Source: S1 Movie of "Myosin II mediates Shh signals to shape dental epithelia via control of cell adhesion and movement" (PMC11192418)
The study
The authors use cultured tissue and mouse genetics to ask how non-muscle myosin II and Shh signalling act in the dental epithelium as the embryonic incisor bud grows down into the mesenchyme.

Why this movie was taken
It is part of the baseline description of normal cell behaviour. A sagittal slice of a control K14CreER;R26mT/mG mandible, about E13.0, is cultured at 37°C and imaged by two-photon microscopy. All membranes are labelled: green (mGFP) where CreER, driven by an epithelial keratin promoter, has recombined the reporter; red (tdTomato) where it has not. Left: overview with four boxes. Right: the boxes enlarged; sb-1 and sb-2 are in the suprabasal layer, b-1 and b-2 in the basal layer. Dots added by the authors mark followed cells: cyan suprabasal, pink basal. Frames are 5 min apart; the clock (h:min) runs from 00:00 to 01:55. Scale bar 20 µm (overview).

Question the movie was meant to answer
What do individual suprabasal and basal cells do over time, including whether they divide and, if so, in what orientation relative to their shape?

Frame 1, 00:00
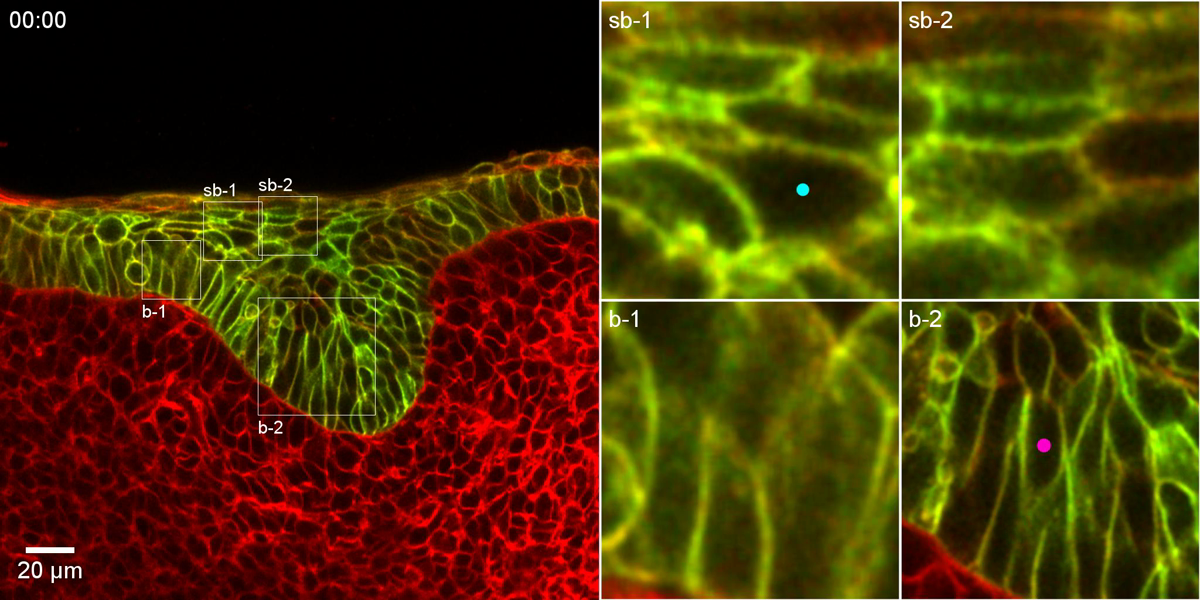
The incisor bud is an ingrowth of oral epithelium into jaw mesenchyme, built from two epithelial populations. Basal cells, which normally rest on the basement membrane, stand tall and narrow, and in the bud they fan out from its core to the mesenchymal border. Above them, suprabasal cells lie flattened and stacked roughly parallel to the oral surface, bridging the mouth of the bud. CreER has switched most epithelial membranes to mGFP, many still carrying some tdTomato, probably protein left from before recombination, while the mesenchyme keeps tdTomato alone.

Growth of such a bud needs new cells, but its shape also depends on where daughters are placed and how cells move. In other developing teeth, suprabasal cells intercalate and contract across the placode to help bend it. Many epithelial cells round up for mitosis and divide along their previous long axis, so the two layers' contrasting shapes could orient divisions differently; the movie can test this.

At 00:00 the bud is already deep. The followed suprabasal cell is elongated along the surface and the followed basal cell along its apical-basal axis, with no new membrane crossing either. A few rounded cells elsewhere, including one beside b-1, may be in mitosis, though membrane label alone cannot show chromosomes.

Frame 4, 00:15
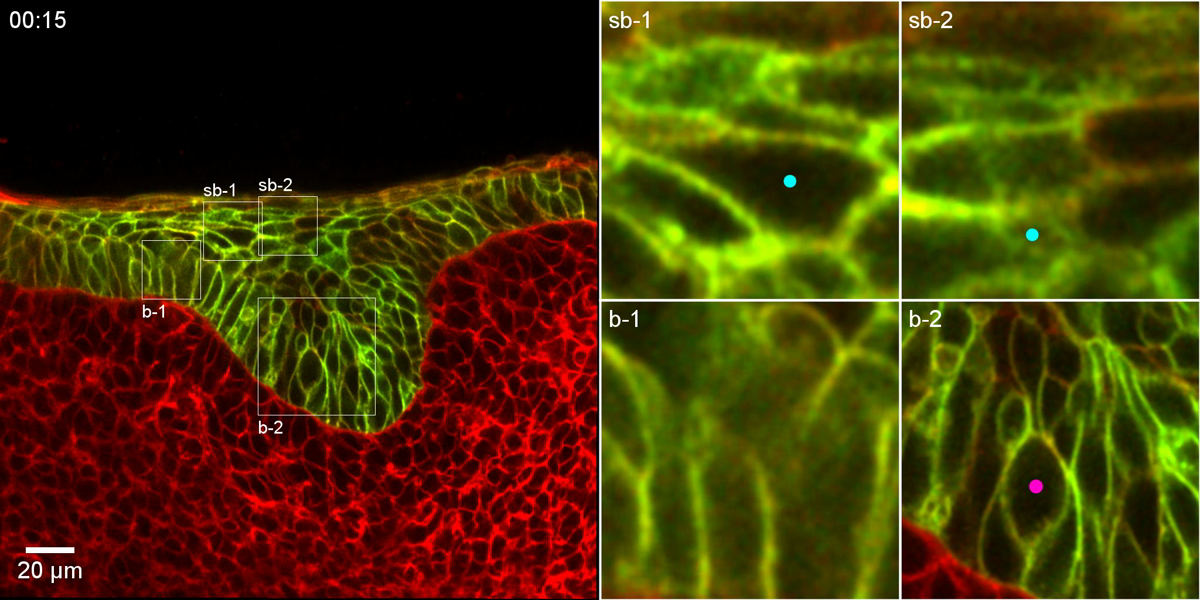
The followed basal cell in b-2 is swelling while the suprabasal layer near b-1 shows mitotic behaviour in an unmarked cell. The b-2 cell's centre shifts about 7 µm toward the mesenchyme and its body broadens from about 7 to 11 µm, keeping tapered ends. In pseudostratified epithelia the nucleus makes the bulge, so this could be nuclear movement or swelling before mitotic rounding; several neighbours broaden too, so optical plane may contribute.

The unmarked suprabasal cell, a circle about 12 µm across at 00:00, stretches along the surface to about 17 µm at 00:05. By 00:10 two smaller cells lie side by side in its place, so it has probably divided within its layer. The rounded basal cell beside b-1, about 10 µm across, does not simply vanish: it becomes pear-shaped at 00:05 to 00:10 and a slim column by 00:15. It is probably re-elongating after mitosis, though no sister is certain.

The sb-1 cell stays flat and lengthens slightly. In sb-2, a followed cell is marked from 00:05 as a thin profile under a neighbour, probably entering the plane or intercalating.

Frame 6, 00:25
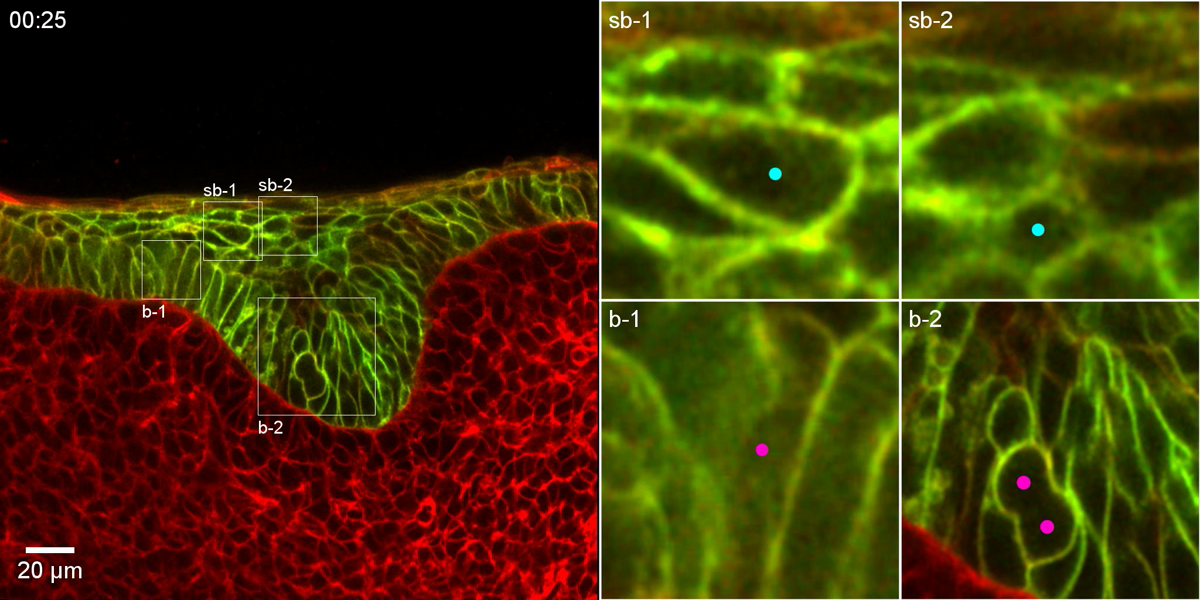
The followed basal cell in b-2 has entered cytokinesis, the first clear division among the marked cells. It was still a single plump oval at 00:20, and by 00:25 its outline is pinched on both sides and the authors mark two daughters. The constriction is probably a contractile actomyosin ring, in which myosin II normally works, though no membrane yet separates the daughters. They lie mainly along the apical-basal axis but tilted by about 28°, some 25° away from the mother's long axis just before, so the match to her shape is only rough at this point. Her swelling at 00:15 now reads better as mitotic rounding than as nuclear movement alone. She divides about half-way up the columns, roughly 18 µm above the mesenchymal border, with a thin strand beneath her that may be a retained basal process or a seam between neighbours.

The sb-1 suprabasal cell has drawn back its pointed side and become blunter and shorter, undoing its earlier extension. This could be early rounding or contraction, and it weakens the idea of sustained sliding. The sb-2 cell opens into a clearer profile beneath its neighbour. In b-1, a basal cell is marked from 00:20, but its borders are too diffuse to judge its state.

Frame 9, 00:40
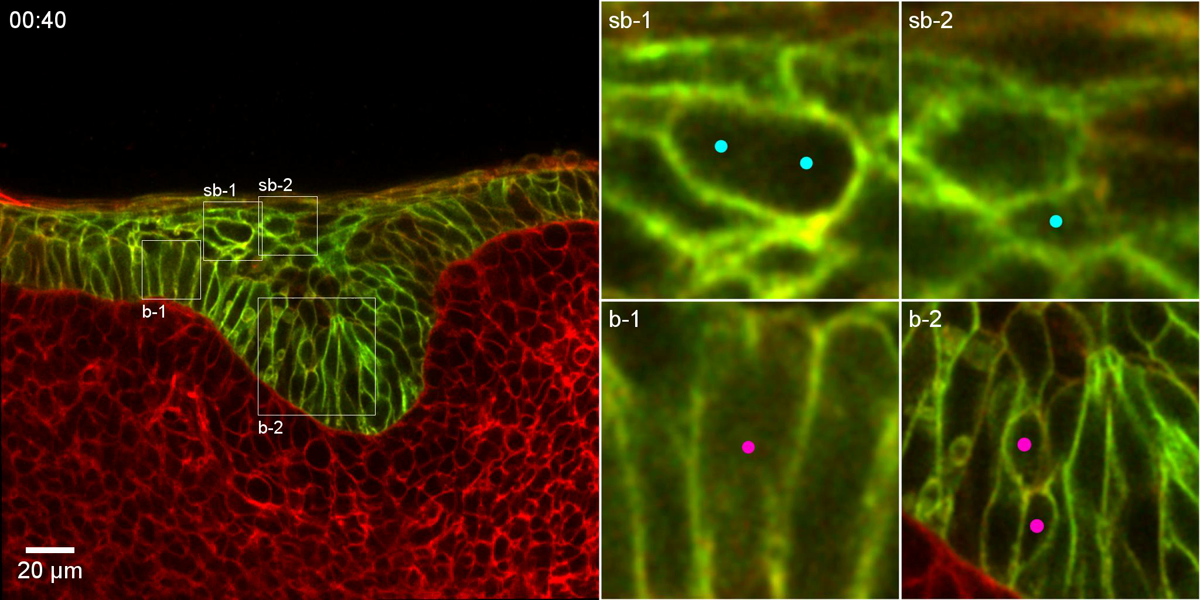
The sb-1 suprabasal cell appears to round up and then begin dividing within its layer. Between 00:25 and 00:35 its tapered side retracts and its body deepens, so the earlier blunting now reads as mitotic rounding. At 00:40 it is a smooth, slightly elongated capsule, and the authors mark two daughters almost parallel to the oral surface, along its earlier long axis. No furrow or dividing membrane is clear yet, so this is probably anaphase, with the spindle lengthening the cell.

The basal division in b-2 is completed much further: a membrane separates the daughters by 00:30, and by 00:40 they have narrowed and their marked centres are about 14 µm apart, up from 8 µm. Most of that comes from the upper daughter moving about 6 µm apically, while the pair's tilt falls from about 28° to 9°. In embryonic mouse epidermis, oblique divisions are also corrected after anaphase, toward perpendicular when the apical daughter has lost basal contact [PMC6959978]; a similar correction, helped by packing between columnar neighbours, could act here.

The b-1 cell now has clearer borders and remains a single, broad column; the sb-2 cell remains undivided.

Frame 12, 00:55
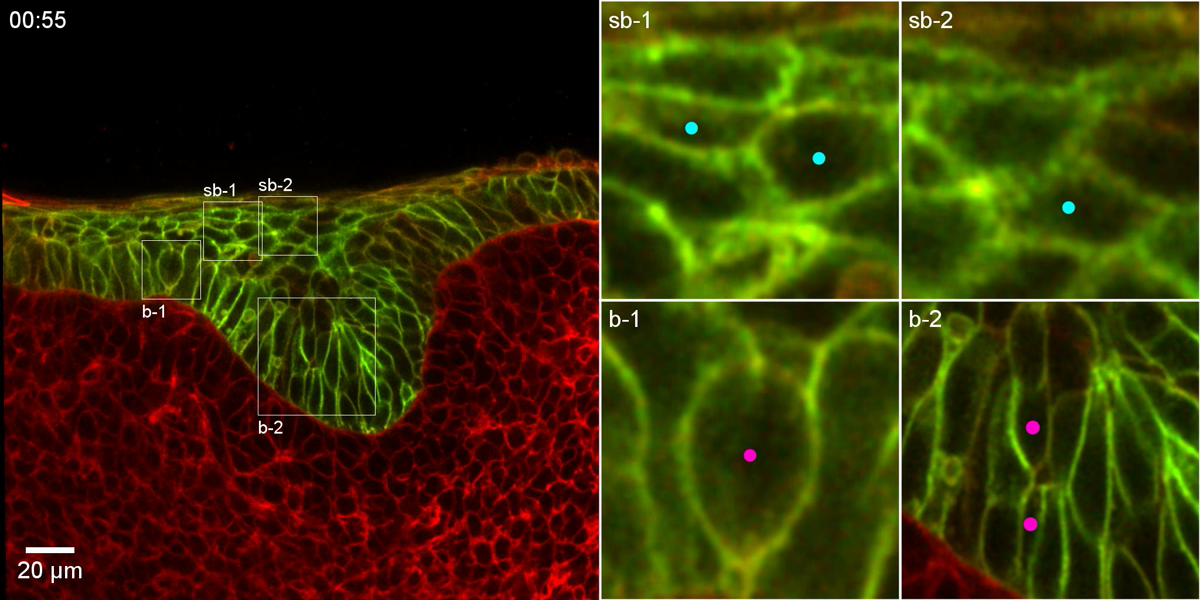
The sb-1 suprabasal cell completes its division within its layer, confirming the earlier reading of anaphase. It goes from one capsule at 00:40 to two rounded daughters by 00:45, with membrane between them. The fast step is probably closure of the actomyosin ring. The daughters then flatten, one sooner than the other, and their marked centres spread from about 7 to 11 µm, still nearly parallel to the oral surface. The division thus places both daughters side by side in the layer, along the mother's original long axis.

The b-1 basal cell now appears to enter mitotic rounding. Still columnar at 00:45, by 00:50 it is a teardrop about 19 by 10 µm, and by 00:55 it is shorter and wider: its apical end has drawn down and its basal part has narrowed to a tail, perhaps keeping contact with the basement membrane. It remains undivided.

The b-2 daughters slim down and lie about 16 µm apart, almost exactly along the apical-basal axis, so the initial tilt is gone. The undivided sb-2 cell broadens beneath its neighbour, consistent with intercalation or more of it entering the plane.

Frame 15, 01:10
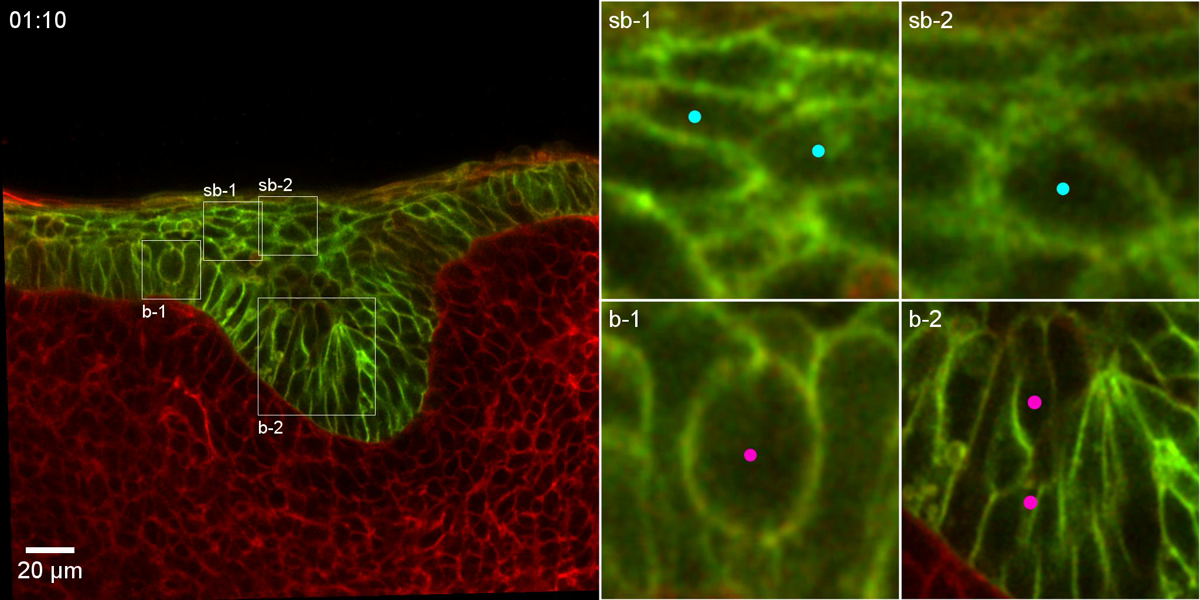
The b-1 basal cell completes its mitotic rounding. By 01:05 its pointed basal end has filled out, and at 01:10 it is a smooth oval with only a faint strand beneath it, which may be a retraction fibre or thin process still reaching toward the basement membrane. Rounding is probably driven by cortical actomyosin tension and osmotic pressure. The cell remains slightly taller than wide, about 15 by 11 µm, so its apical-basal axis is not erased and could still guide the spindle. No furrow is visible.

The sb-2 suprabasal cell now seems to round too. A cramped wedge at 01:00, by 01:05 it is a broad oval pushing into the space of the neighbour above, still somewhat longer along the surface. Its earlier broadening may therefore have been the start of rounding rather than intercalation, though a shift in optical plane could contribute.

Both daughter pairs hold their spacing, about 10 µm in sb-1 and 16 µm in b-2. The b-2 pair is nevertheless still moving: both marked bodies shift about 4 µm apically together, away from the mesenchyme, and a bright membrane beside the upper daughter moves with it. The cell bodies may be repositioning within the column after division.

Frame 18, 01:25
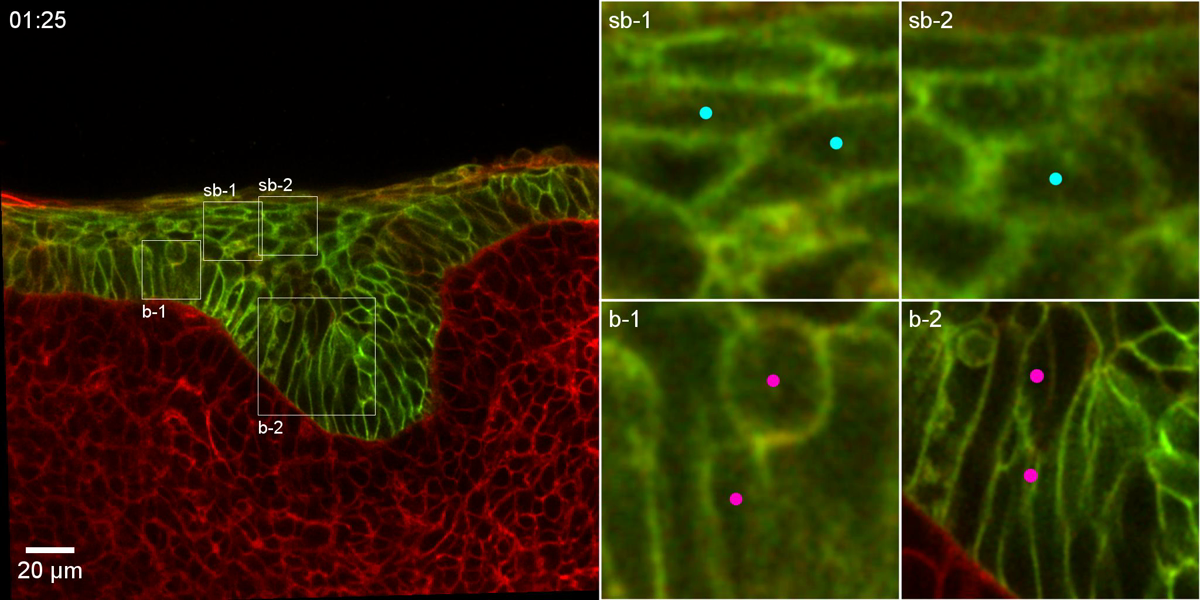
The b-1 basal cell divides along its apical-basal axis, so the slight elongation it kept after rounding did match the division axis. A single oval at 01:10, by 01:15 it is two daughters with membrane between them, so anaphase and furrowing took less than about five minutes, compared with the slower rounding. The daughters sit one above the other, about 10 µm apart, with a tilt growing from roughly 10° to 17°.

They then behave differently. The apical daughter is still round at 01:25, with a short membrane strand beneath it, while the basal daughter, rounded at 01:20, loses its clear outline. It may be re-elongating toward the basement membrane or slipping partly out of the plane.

The sb-2 cell broadens until 01:20 but stays undivided, and its border is blurred by 01:25, so mitosis remains unproven. The sb-1 daughters are now flattened, lying along the surface like their mother before mitosis. The b-2 pair keeps its spacing and orientation but shifts another 4 to 5 µm apically, bringing the upper daughter close to the apical ends of the neighbouring columns. This could be movement within the column or the start of its displacement toward the bud's core.

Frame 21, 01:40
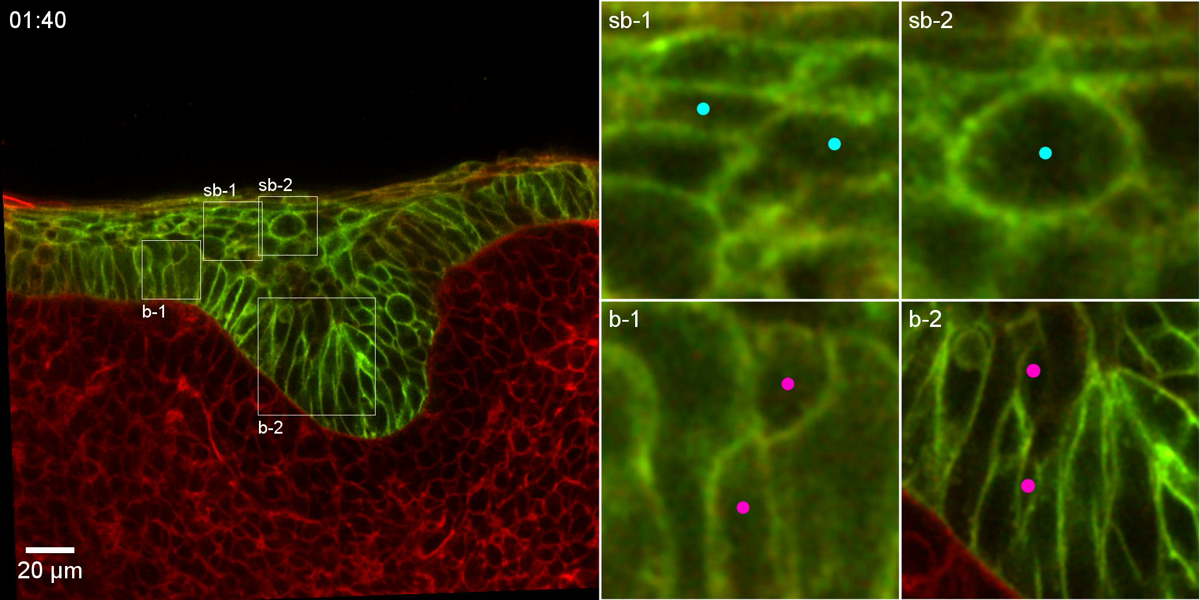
The sb-2 suprabasal cell has very probably entered mitosis. Its border is still blurred at 01:30, an oval emerges by 01:35, and by 01:40 it is a smooth, sharply bounded capsule that has displaced the neighbour above. This favours mitotic rounding over intercalation, although some of the sudden sharpness may come from the cell moving into the plane. The cell is about 15 by 11 µm and longest along the surface, so, like b-1 at 01:10 but turned roughly 90°, it keeps an axis that could guide the spindle. No furrow is visible.

The b-1 sisters diverge in shape. The basal one now shows clear sides as a column about 7 µm wide extending toward the basement membrane, so its earlier fading was not lasting loss from the plane. The apical one stays round until 01:30, then narrows to a tapered wedge, but it remains only 9 to 10 µm long and shows no process reaching the basement membrane. An oblique membrane separates them and their axis tilts about 20°. Whether the apical daughter will rejoin the columns or be left above them is undecided.

The sb-1 daughters are unchanged; the b-2 marked centres are farther apart, about 19 µm.

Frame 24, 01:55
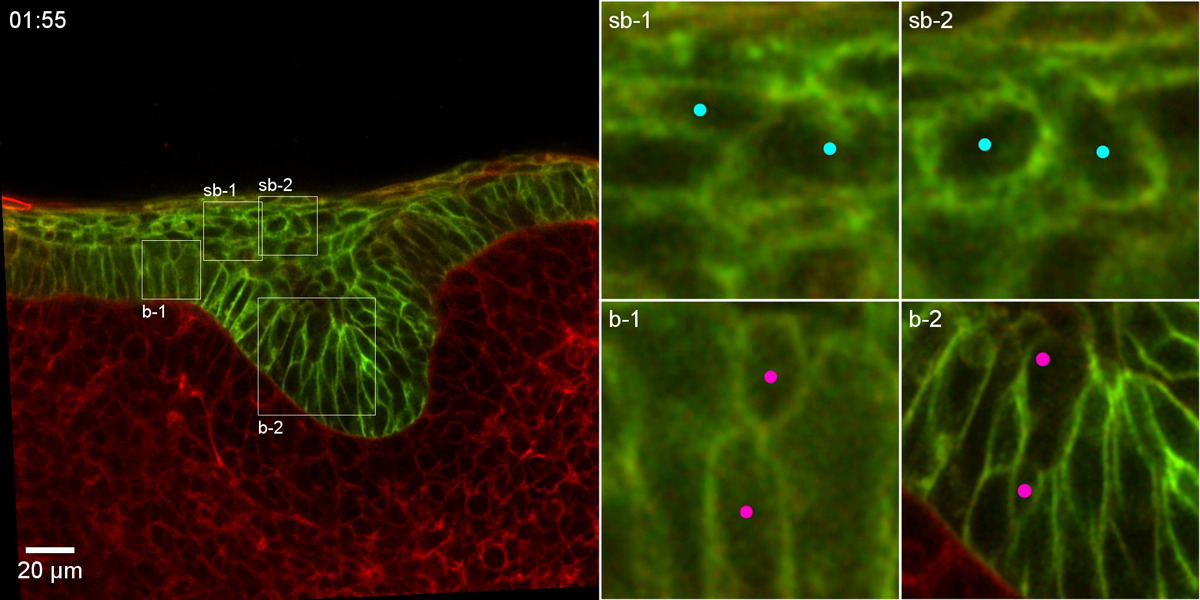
The sb-2 suprabasal cell divides within its layer, confirming mitosis. By 01:45 it lengthens along the surface from about 15 to 17 µm without deepening, as expected of anaphase. By 01:50 membrane separates two daughters, probably after actomyosin ring closure. They settle about 10 µm apart, within a few degrees of the surface; one remains oval while the other becomes angular, so re-flattening has only begun.

The b-1 daughters now stack end to end, the apical wedge tapering onto the rounded top of the basal column. Their tilt halves to about 10° by 01:45 and holds; the apical daughter is still short and shows no process to the basement membrane. The b-2 marked centres spread from about 19 to 22 µm, mostly by the upper one moving apically to the edge of the bud's core. Re-elongation, nuclear movement or displacement toward the suprabasal cells could explain this.

The sb-1 pair is stable. All four followed divisions thus follow their layer's axis: along the surface in suprabasal cells, apical-basal in basal cells. Three began within about 15° of the rounded mother's long axis, but b-2 began about 25° off and aligned afterwards. This is compatible with shape-guided orientation, but four chosen cells cannot establish cause.

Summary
The incisor bud adds cells through two epithelial populations whose contrasting shapes are matched, in the followed cells, by contrasting divisions. Columnar basal cells span toward the mesenchyme, while flattened suprabasal cells bridge the mouth of the bud. A basal cell (b-2) rounded, pinched at 00:25 and had separate daughters by 00:30; its daughters' marked centres moved from about 8 to 22 µm apart by 01:55, and both shifted apically together between 00:55 and 01:25. A suprabasal cell (sb-1) rounded by 00:35 and divided by 00:45, and its daughters flattened again within their layer. The b-1 cell became a teardrop at 00:50, an oval at 01:10 and two stacked daughters at 01:15; the basal one lengthened, while the apical one only narrowed to a short wedge. The sb-2 cell rounded by 01:40 and divided along the surface by 01:50. An unmarked suprabasal cell near b-1 probably also divided along the surface by 00:10. Rounding and furrowing probably use cortical actomyosin, known from other cells but not imaged here. The bud reached about 60 µm below the flanking epithelium at both start and end, so the visible work was cell division and repacking rather than invagination.

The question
All four followed cells divide. Both suprabasal cells divide nearly parallel to the oral surface (sb-1, 00:40–00:45; sb-2, 01:45–01:50), and both basal cells divide roughly apical-basally (b-2, 00:25–00:30; b-1, 01:15). Three axes lie within about 15° of the rounded mother's long axis; b-2 starts about 25° off and aligns by 00:55. Vertical divisions are also enriched in the molar placode, where they build suprabasal layers [PMC4760321]. The movie clearly answers what these cells do, but only partly what the layers do. The authors chose four cells, the views are thin optical sections that miss tilt in depth, and spindles are unlabelled. Another movie of the same study (S4) shows basal cells dividing horizontally as well as vertically, so columnar shape alone cannot fix the axis. Shape guidance remains a correlation.

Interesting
1. Both basal cells round and divide about half-way up their columns (b-2, 00:25, roughly 18 µm from the mesenchymal border; b-1, 01:15), whereas nuclei of pseudostratified epithelia usually move apically before mitosis [PMC7342018]. Beneath a suprabasal layer there may be no free apical surface to reach. I am fairly sure of the positions, but not of how common this is. Mapping mitoses in 3D with a nuclear reporter and phospho-histone H3 would test it.

2. The b-2 daughters begin tilted by about 28°, align by 00:55, and the upper one ends near the bud's core. In epidermis, oblique divisions turn perpendicular after anaphase when the apical daughter has lost basal contact [PMC6959978]; the same could happen here. The alignment is clear, the fate unknown: other movies of this study show apical daughters deposited suprabasally (S2) or re-entering the basal layer over several hours (S3), longer than this movie lasts. Sparse clonal labelling with basement-membrane staining and longer 3D tracking would distinguish these.

3. Sisters change shape at different times or to different degrees (sb-1, 00:45–00:55; b-1, 01:25–01:55; perhaps sb-2, 01:55). Crowding, or inheritance of the b-1 mother's basal process by only the lower daughter, could explain this. I am moderately sure, since focus contributes. 3D imaging with myosin reporters, plus laser ablation of neighbours, could test it.

